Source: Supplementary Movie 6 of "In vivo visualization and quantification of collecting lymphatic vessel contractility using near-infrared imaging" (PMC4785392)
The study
The authors surgically expose a collecting lymphatic vessel on the inside of the flank skin of living, anaesthetised mice, fill it with a near-infrared tracer infused into the inguinal lymph node, and film it to develop ways of measuring vessel diameter and contractions.

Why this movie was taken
It belongs to a test of prostaglandin F2α, dripped onto the vessel at 1, 10 or 60 µmol/L, with 0.1% DMSO as vehicle control. Here 40 µL of 1 µmol/L is added at 2 min on the printed clock; this vessel had earlier received DMSO. Single panel, greyscale: the bright band is the vessel, filled with the tracer P20D680, which marks the fluid inside it. The mouse strain is not stated for this movie. Stereomicroscope, 63x magnification, acquired at 2.5 frames/s for about 8 min, played at 30x normal speed; about 400 distinct frames in the file, so roughly 1.2 s apart. Scale bar 200 µm.

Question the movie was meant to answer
Do the vessel's contractions, width or brightness differ before and after the drug is added, and if so, how and when?

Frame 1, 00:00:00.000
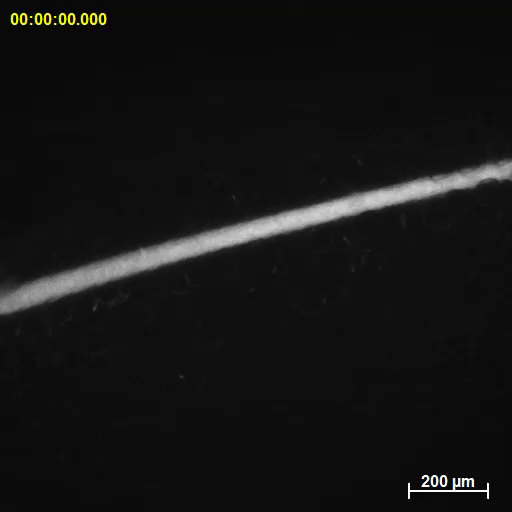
A collecting lymphatic vessel is a tube of endothelium wrapped in lymphatic muscle cells, divided by one-way valves into segments that pump. In such vessels generally, stretch and pacemaker depolarisations open calcium channels, an action potential spreads from muscle cell to muscle cell, and the wall briefly squeezes, pushing lymph past the next valve before relaxing to refill. Superimposed on these beats is tone, the sustained partial contraction that sets resting width. Prostaglandin F2α acts through the Gq-coupled FP receptor, which raises calcium in smooth muscle, so it could change tone, beat rate or beat strength; the low 1 µmol/L dose will test this from 2 min onward.

For now the vessel is untreated apart from its earlier DMSO. P20D680 fills the lumen without a break, and the surroundings stay dark, so the vessel is patent and largely retains the tracer. The lumen is roughly 60 µm wide along most of its length and somewhat narrower toward one end, where the margin is notched, possibly by a valve, local constriction or overlying tissue. No segment is pinched shut. A single frame cannot say whether the wall is relaxed or partway through a beat, so this width is only a provisional baseline.

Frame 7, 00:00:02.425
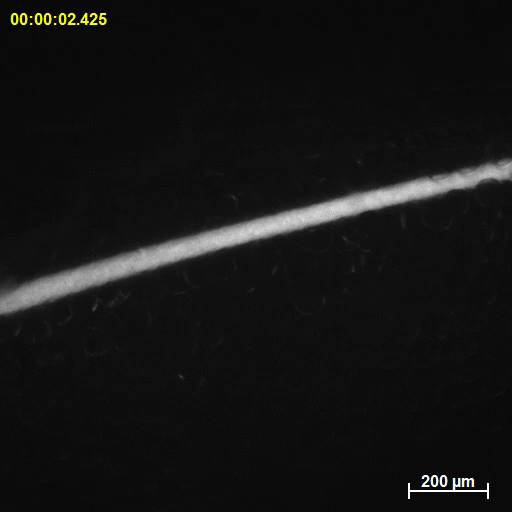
The lymphatic muscle holds steady over these 2.4 s: the lumen keeps its roughly 60 µm width, no narrowing travels along the wall, and the tracer's brightness stays about the same, so there is no visible sign of a beat emptying or refilling this stretch. The vessel is probably between contractions, with its muscle cells near resting calcium and only tone setting the width. A sustained, partly contracted state would look the same, and so would beats too shallow to see at this magnification.

This makes the first frame's width a little more credible as a baseline, but 2.4 s is too short to call the vessel quiescent, since collecting vessels in mice can pause for several seconds or longer between beats. The notched margin at the narrower end also keeps its shape, which fits a fixed feature such as overlying tissue or a valve site better than a passing contraction.

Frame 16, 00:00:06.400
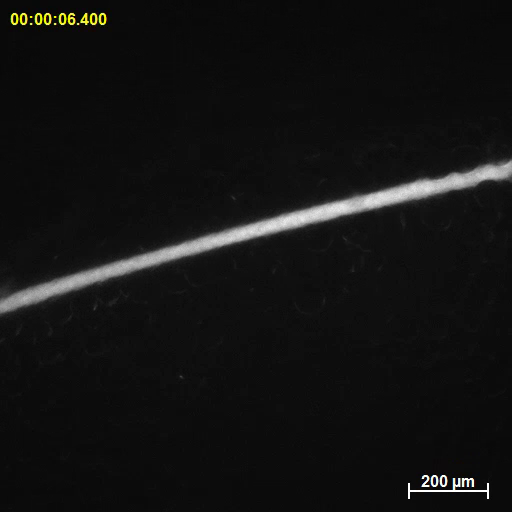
The lymphatic muscle is contracting, before any PGF2α, so this vessel has spontaneous activity. From the wide state, the lumen begins to narrow by about 4 s and continues to 6.4 s, falling from roughly 60 to 40 µm in the wider stretch, with most of the change between 4.0 and 5.6 s. The muscle cells are probably shortening together as calcium enters during conducted action potentials. Narrowing seems to begin within the wider stretch slightly before its far end, but spread is too fast to be sure at this sampling; in other lymphatics the electrical wave travels at about 10 mm/s (PMC12148206). Passive emptying into a relaxing neighbouring segment could also narrow the lumen.

Tracer remains in a continuous column, so the squeeze ejects only part of the lymph. The signal brightens as narrowing begins, perhaps because more concentrated tracer arrives; a thinner column alone should look dimmer. The notched end narrows later and much less, and it briefly gains tracer while the main stretch is losing it, so it is probably receiving displaced lymph, although mechanical restraint could also limit its narrowing. Flow direction is not resolved. The early width now looks like a relaxed baseline, but relaxation must follow before this counts as a complete beat.

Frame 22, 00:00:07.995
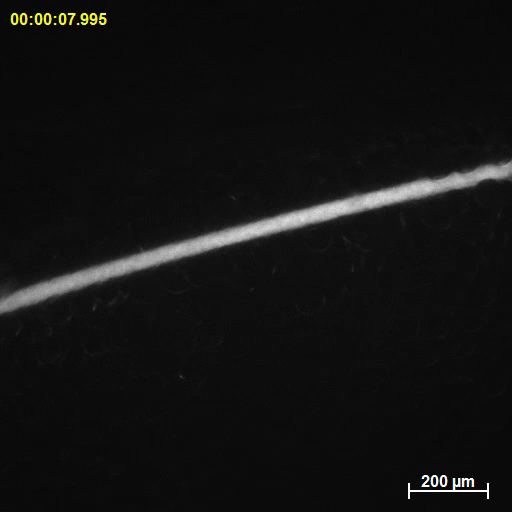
The main stretch of the vessel has passed its tightest point and is starting to relax. Its lumen stays near 40 µm until about 7.2 s, then widens modestly to about 46 µm by 8.0 s, most clearly in the middle and toward the wider end. Calcium is probably falling in these muscle cells as the action potential ends, letting lymph refill the lumen. The vessel has not yet regained its roughly 60 µm resting width, so the beat is incomplete.

The notched end does the opposite: its lumen narrows and its indentations deepen while the rest reopens. Its muscle may be contracting later, or its lymph may be draining into the reopening stretch or onward out of view; flow direction remains hidden. This weakens my earlier suggestion that this end is mechanically restrained. Faint rounded outlines nearby resemble fat cells, which may press into the wall and shape the notches. All this precedes PGF2α, so uneven timing is part of the baseline.

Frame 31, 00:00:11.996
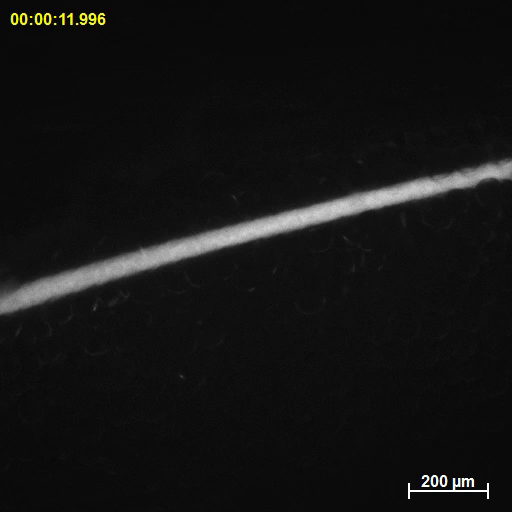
The vessel completes its first visible beat: its muscle relaxes and lymph refills the lumen, from about 46 µm back towards the roughly 60 µm starting width. Most of the widening is over by 10.4 s, after which the wall creeps outward more slowly. The lumen took about 2–3 s to close but needs about twice as long to refill, so a fast squeeze and a slow recovery are part of this vessel's normal beat, as expected if excitation spreads quickly while calcium is removed, and elastic recoil and incoming lymph reopen the tube, more gradually. If the lumen stays roughly circular, shrinking from about 62 to 40 µm displaces nearly 60% of its volume; tracer in this stretch falls by only about a third, so the wall may flatten or tracer-rich lymph may enter.

The notched end also recovers, slightly later: by 9.6 s fainter tracer is filling its upper indentations, which fits either later muscle contraction or delayed refilling. One rounded indentation on the opposite margin persists throughout, so a neighbouring fat cell pressing on or covering the vessel probably explains that one. The early width now stands as a relaxed, pre-drug baseline, although one beat cannot give a rate.

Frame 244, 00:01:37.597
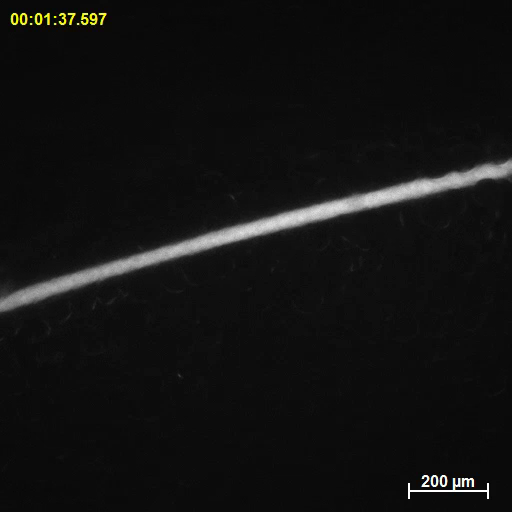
The vessel has kept pumping regularly up to about 22 s before PGF2α, so rhythmic beating is its baseline state. Tight states follow one another every 13–18 s, about 15 s on average, or roughly 4 beats per minute. In the latest cycle the lymphatic muscle is tight at 1:22.4 and lymph refills the lumen to slightly over 60 µm by 1:28.0. The wall holds for about 6 s, then closes within about 2 s and is near 40 µm at 1:37.6, 15 s after the previous tight state. The pause is probably when pacemaker depolarisation builds towards the next action potential.

Resting width matches the opening seconds and each beat closes to about the same width, so neither tone nor beat strength is drifting before the drug. The notched end again narrows after the wider stretch, supporting a repeatable delay. Tracer fades during this pause and brightens as squeezing starts, perhaps because still lymph photobleaches until flow replaces it. A small dim patch inside the lumen, near the notched end, could be a valve or overlying tissue.

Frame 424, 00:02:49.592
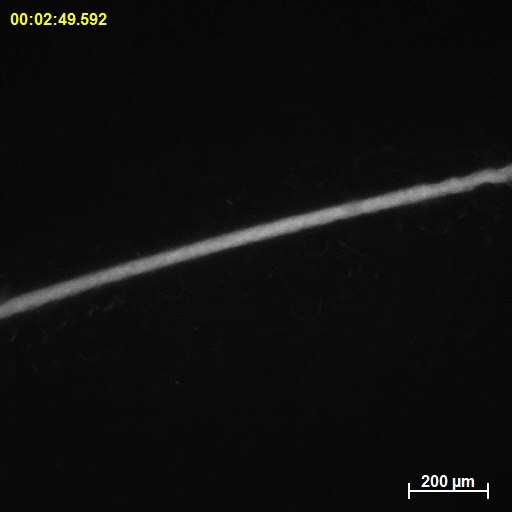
The vessel is now beating faster and relaxing less fully, about 50 s after PGF2α was added. Its position jumps at about 2:01–2:03, when the drop probably lands, and the next beat, tight at 2:07, comes on the old schedule. Intervals then shorten to 12, 8, 9.6 and 7.2 s, the last of these tight at 2:44 (about 8 beats per minute, against 4 before), and a new squeeze starts after 2:48.8. Most of the gain comes from losing the wide pause. Probably FP receptor signalling releases stored calcium and depolarises the muscle, so it reaches threshold sooner; the gradual onset fits this better than a mechanical jolt, although the vehicle remains a possible cause within this recording alone.

The relaxed lumen shrinks from about 62 to 50 µm and the tight lumen from about 40 to 33 µm. Each beat still removes a similar fraction, nearly 60% if the lumen is round, so the whole beat has moved to a narrower range, from raised tone, shorter filling time or both. P20D680 is as bright in the relaxed lumen at 2:15 as before the drop and only then fades, by about a third, so the fluid film alone does not explain it; a thinner column accounts for part and less tracer arriving may add to it. The dim patch persists in wide and narrow states, favouring a fixed structure such as a valve.

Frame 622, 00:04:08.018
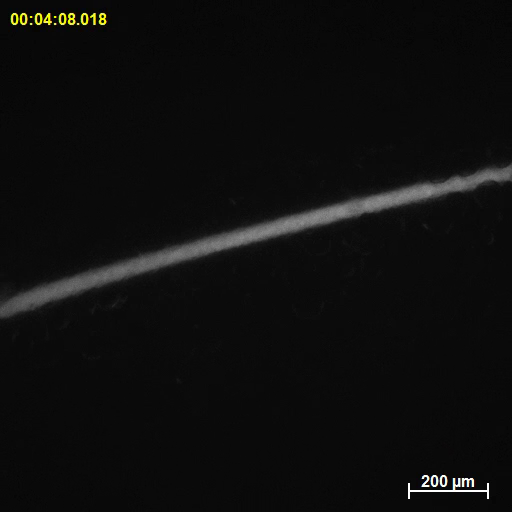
The vessel has gone through its fastest pumping and slowed again by two minutes after PGF2α. Between 2:51 and 3:16 the tight states come every 5–7 s (about 9–10 beats per minute), then every 8–10 s until 3:53, and the last interval, to 4:04, is about 11 s (about 5 beats per minute). The response therefore lasts over a minute and fades gradually, fitting FP receptor signalling that wanes as the drug is diluted or the receptors desensitise, although slow recovery from a disturbance would look similar.

At the peak the lymphatic muscle barely relaxes: the lumen refills only to about 45 µm before the next squeeze, and each beat expels about half of its volume if the lumen is round, against nearly 60% before the drug. As the pauses return, the relaxed width recovers to about 55 µm while the tight width stays near 33 µm, so the expelled fraction returns to about 60%. That link suggests that lack of filling time limits the fast beats, although raised tone could contribute; the recovered width argues against lasting strong tone. The notched end remains narrow as the main stretch reopens, so its delay persists. P20D680 is dim during early refilling, and in the preceding beat it brightened as the lumen widened, probably because the lymph column thickens and fresher tracer enters.

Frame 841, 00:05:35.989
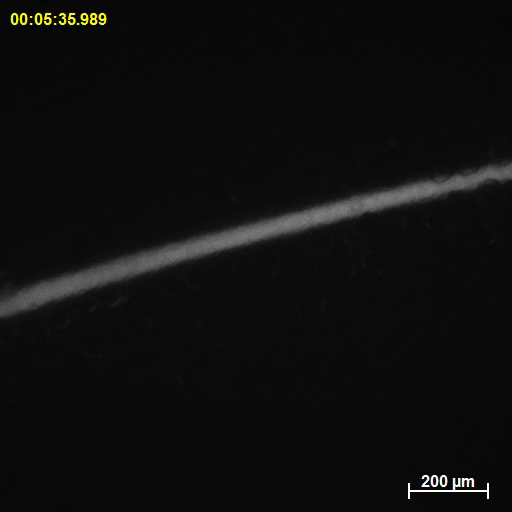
The vessel has settled into a steady rhythm some three and a half minutes after PGF2α, with tight states 10–13 s apart (about 5 per minute), still slightly faster than the roughly 4 per minute before the drug. The lymphatic muscle squeezes the lumen from about 55–57 to about 33 µm. Both ends of the beat are narrower than the earlier 62 and 40 µm, so a little tone may remain, and each beat expels about 60–65% of the volume if the lumen is round, only slightly more than before. The vessel's edges are softening as focus drifts, so that small gain in depth is uncertain.

Within the latest beat, the lumen closes within about 1.6 s, stays tight for about 2 s, then takes nearly 5 s to refill, the same course as before the drug. The wide pause is shorter, so the remaining change lies in when the next beat fires rather than in how the muscle contracts or relaxes. P20D680 has continued to fade in the relaxed lumen although its width is steady, so the thickness of the column does not explain it; less tracer may be arriving, or the tracer may be bleaching. Within each beat it dims most in the wider end while that is tight, as expected of a thinner column. The notched end and dim patch persist.

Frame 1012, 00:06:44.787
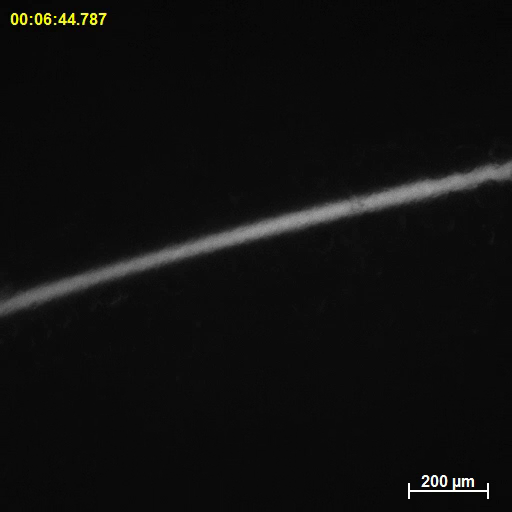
The vessel keeps its slow, deep rhythm nearly five minutes after PGF2α: tight states are 11–14 s apart, nearly 5 per minute, and the lymphatic muscle is squeezing again about 12 s after the last tight state began. The lumen stays near 31 µm from 6:32.0 to 6:33.6, refills to about 55 µm by roughly 6:40, then narrows to about 40 µm between 6:43.2 and 6:44.8. Fast closure and slow refilling follow the same course as before the drug. The squeeze is at most slightly deeper than then, and softer focus makes that hard to judge.

The notched end is well filled while the main stretch is narrow, and its upper indentations shallow out, so it is probably receiving displaced lymph before contracting later. The dim patch now looks like a mark across the lumen, which favours a valve; yet it has sharpened while the vessel's edges softened, so a structure lying over the vessel remains possible.

P20D680 stays dim during refilling and brightens by 6:43.2, before clear narrowing, as the lumen widens slightly. Bleaching of still lymph alone fits this poorly; more tracer-rich lymph probably arrives just before the squeeze, perhaps from a neighbouring segment contracting.

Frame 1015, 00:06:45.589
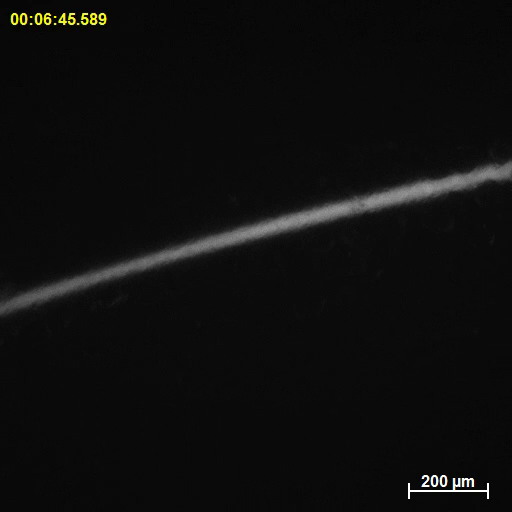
The lymphatic muscle is finishing its squeeze: over 0.8 s the main stretch narrows from about 40 to 35 µm, most clearly toward the end away from the notches. Closure is slowing, from roughly 12 µm/s over the previous 1.6 s to about 6 µm/s, probably because the muscle is nearing its shortest working length while calcium remains high. If the lumen stays round, this beat has now expelled about two thirds of the lymph it held at its widest, similar to the beats of the last two minutes.

P20D680 dims as the lumen narrows, as expected of a thinner column, yet it remains continuous, so the wall does not close fully. Beyond the dim mark, the lumen leading to the notched end stays comparatively wide and bright. That difference fits lymph passing an open valve into a segment that contracts later, although leaflets and flow direction are not resolved. The deep contraction persists, but this short interval adds nothing about rate or whether PGF2α caused it.

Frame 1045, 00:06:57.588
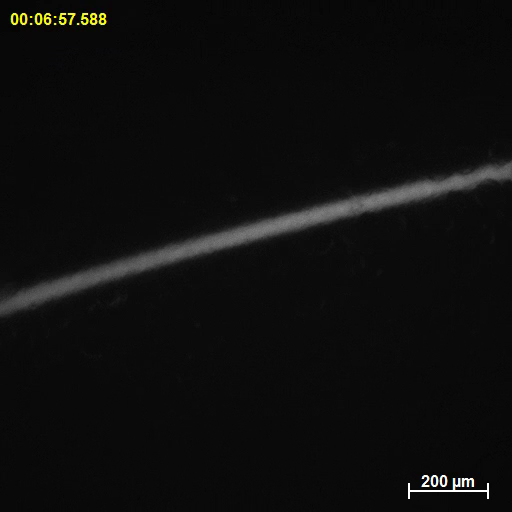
The lymphatic muscle completes its relaxation and has just begun the next squeeze, so the regular pumping continues nearly five minutes after PGF2α. From about 35 µm, the lumen is reopening by 6:48.0, reaches roughly 53 µm by 6:51.2 and about 55 µm by 6:53.6. The wall stays wide until 6:56.8, then narrows to just under 50 µm by 6:57.6. This matches nearly the same phase of the previous beat about 13 s earlier, giving nearly 5 beats per minute, slightly above the pre-drug rate of about 4.

Refilling again takes far longer than closure, as it did before the drug. Gradual calcium removal or limited inflow could explain it, but recovery to about 55 µm argues against strong sustained constriction. The notched end keeps narrowing into the first seconds of the main stretch's reopening and then slowly refills, so its delay of roughly a second persists. P20D680 stays dim throughout refilling, recovering only a few per cent, and does not brighten before this squeeze. The early arrival of tracer-rich lymph seen before the previous squeeze is therefore not needed for every beat. How deep this beat becomes is not yet visible.

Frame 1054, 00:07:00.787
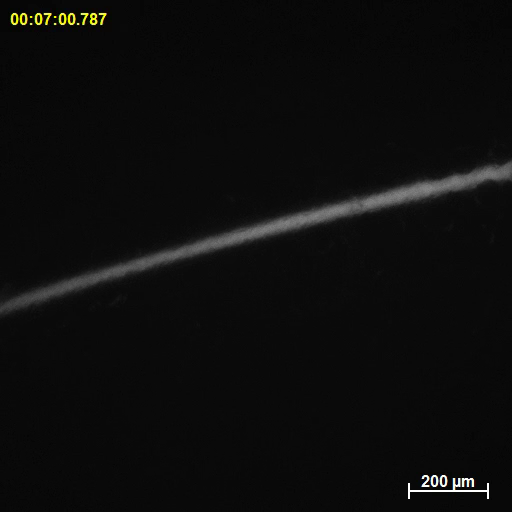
The lymphatic muscle completes another deep squeeze and holds it. The main stretch narrows from just under 50 to about 33 µm within 0.8 s, reaches about 30 µm through 7:00.0, and by 7:00.8 is just beginning to reopen. Fast closure fits conducted excitation recruiting the muscle cells almost together, while the roughly 2 s hold probably reflects calcium staying high long enough to keep them shortened. If the lumen is round, this beat expels about 70% of the lymph held at its widest, among the deepest so far. The tight state comes about 12.8 s after the last, so the slow, deep rhythm persists without showing that PGF2α caused it.

Beyond the dim mark, the vessel stays comparatively wide and bright, and the notched end gains tracer as the main stretch empties, again fitting lymph moving into a segment that contracts later. It brightens without widening, however, so it may be receiving more concentrated lymph while its own wall is already tensing. Its rounded indentation becomes shallower, as it would if the wall drew away from a neighbouring fat cell or if filling pressure pushed against it.

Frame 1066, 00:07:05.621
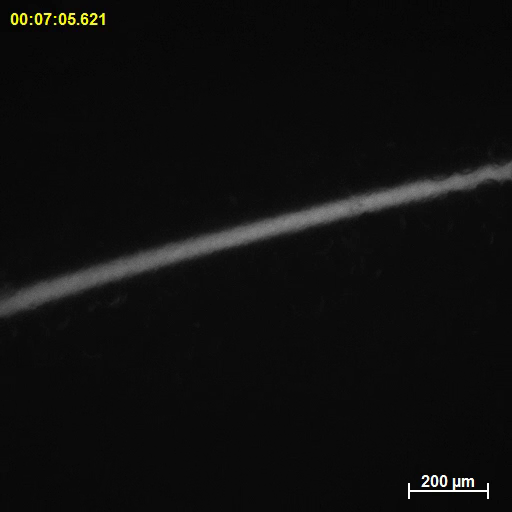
The lymphatic muscle is relaxing and lymph is refilling the main stretch, so the deep beat ends in another near-complete recovery. From little over 30 µm, the lumen reaches roughly 44 µm by 7:02.4 and 51 µm by 7:04.0, then slows towards 54 µm by 7:05.6. Early widening is probably driven by elastic recoil as muscle calcium falls, and it would slow as recoil is spent and filling pressure evens out. If the lumen is round, its volume roughly triples. The time course resembles the previous refill and those before the drug, so gradual relaxation is a stable property of this vessel and tone is not building up.

P20D680 brightens as the main stretch reopens, unlike in the previous refill, so the incoming lymph carries more tracer this time. The notched end stays narrow for the first second or two and then widens slowly with the main stretch, while its rounded indentation deepens again. Later relaxation there, with a valve at the dim mark limiting exchange, would explain the lag, but lymph draining back into the relaxing stretch could look similar because flow and leaflets are unresolved.

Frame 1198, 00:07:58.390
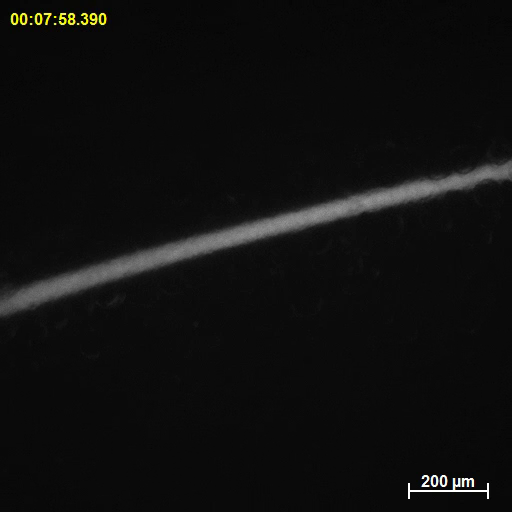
The vessel ends the recording still pumping deeply and slowly, almost six minutes after PGF2α, with its last tight states about 13 s apart (nearly 5 beats per minute, against about 4 before the drug). In the latest beat, the lymphatic muscle starts squeezing after 7:48.8 and closes the lumen from about 57 to 33 µm by 7:51.2. It stays tight until 7:52.8, then refills to about 47 µm by 7:54.4 and 55 µm by 7:56.8, with no new squeeze by 7:58.4. Rapid excitation and slower relaxation therefore remain its pattern, as they were at the start.

The notched end widens slightly and gains tracer during the first second of the main squeeze, narrows through the hold and early reopening, then refills with the rest. The dim mark is fainter, perhaps because focus shifted, so the valve interpretation remains tentative.

Across the recording, the clear change is a run of faster beats with incomplete refilling, starting within about half a minute of the drop and fading over the next minute or two. A slightly narrower lumen, a slightly faster rate and at most a modestly deeper squeeze remain. Probably FP signalling raised excitability and, briefly, tone, but this vessel's recording alone cannot exclude the vehicle or drift.

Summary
A collecting lymphatic pumps by cycling lymphatic muscle between relaxation, when lymph fills the lumen, and contraction, when it is expelled; valves generally keep flow one-way. This vessel was already pumping before PGF2α. Its muscle narrowed the lumen from about 62 to 40 µm about every 15 s (13–18 s, roughly 4 per minute), closing within 2–3 s and refilling over more than 5 s.

At about 2:01–2:03 the vessel shifts and briefly blurs, consistent with the drop landing. The next beat came on schedule; then intervals shortened to about 6.5 s (roughly 9 per minute) between 2:37 and 3:16, and the relaxed lumen shrank to about 45 µm. From 3:16 the rate eased, reaching about 5 per minute by 4:04 and staying there to the end, still slightly above baseline, while the lumen cycled between about 57 and 33 µm. FP receptor signalling through calcium probably drove the acceleration, though the movie does not show the mechanism.

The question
Yes, contractions, width and brightness all differ after addition. Rate roughly doubles within about 40 s of the drop and falls back over the next minute or two. Relaxed width drops from about 62 to 45 µm, then recovers to about 57 µm; tight width falls from about 40 to 33 µm and stays there. If the lumen is round, each beat expels nearly 60% before the drug, about half during the fast run, and about 60–70% late; softer focus from about 3:20 makes the late gain uncertain, and the tracer content of the stretch falls by less than these figures, so they are upper estimates. Brightness does not step down at the drop: the relaxed lumen is as bright at 2:15 as before, falls by about a third by 2:48, and roughly halves by 5:25 before a small recovery. A thinner column explains only part; less tracer arriving, bleaching and focus remain possible.

The companion recording of the same vessel with vehicle shows a similar jolt at 2 min but no acceleration (about 14 s intervals before and after), a wider rather than narrower relaxed lumen, and no fading. The companion 10 µmol/L recording shows narrowing, a burst of faster beats and fading. PGF2α is therefore the likelier cause, although each is a single recording and the order of treatments was fixed.

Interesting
First, contraction in the main stretch precedes that in the notched end by about a second: the notched end gains tracer as the main stretch closes (0:04.8, 6:44.8, 7:50), narrows during the hold and early reopening, then refills. In other lymphatics the electrical wave travels at about 10 mm/s (PMC12148206), which would cross this field in well under a second, so the lag may reflect lymph being pushed into a separate segment, perhaps through a valve at the dim mark. I am fairly confident of the timing, less so of the valve, because the mark sharpened as the vessel's edges blurred and could lie over it. Particle tracking with labelled valve endothelium would test it.

Second, faster beating coincides with less filling, so the roughly doubled rate probably raised output per minute little: the round-lumen volume per beat falls by about half. Short pauses may leave too little time to refill, or tone may rise. Pacing the vessel at matched rates without drug, and measuring width in calcium-free solution, would separate these.

Third, tracer brightens at the onset of most squeezes, and in some beats (0:02–0:04, 6:42–6:43) it does so while the lumen is still widening slightly. A neighbouring segment may deliver tracer-rich lymph, whose stretch helps trigger the next beat; but the squeeze at 6:57 starts without any such brightening, so delivery is not required. Wider-field imaging with a muscle calcium reporter, plus controlled filling pressure, would test it.

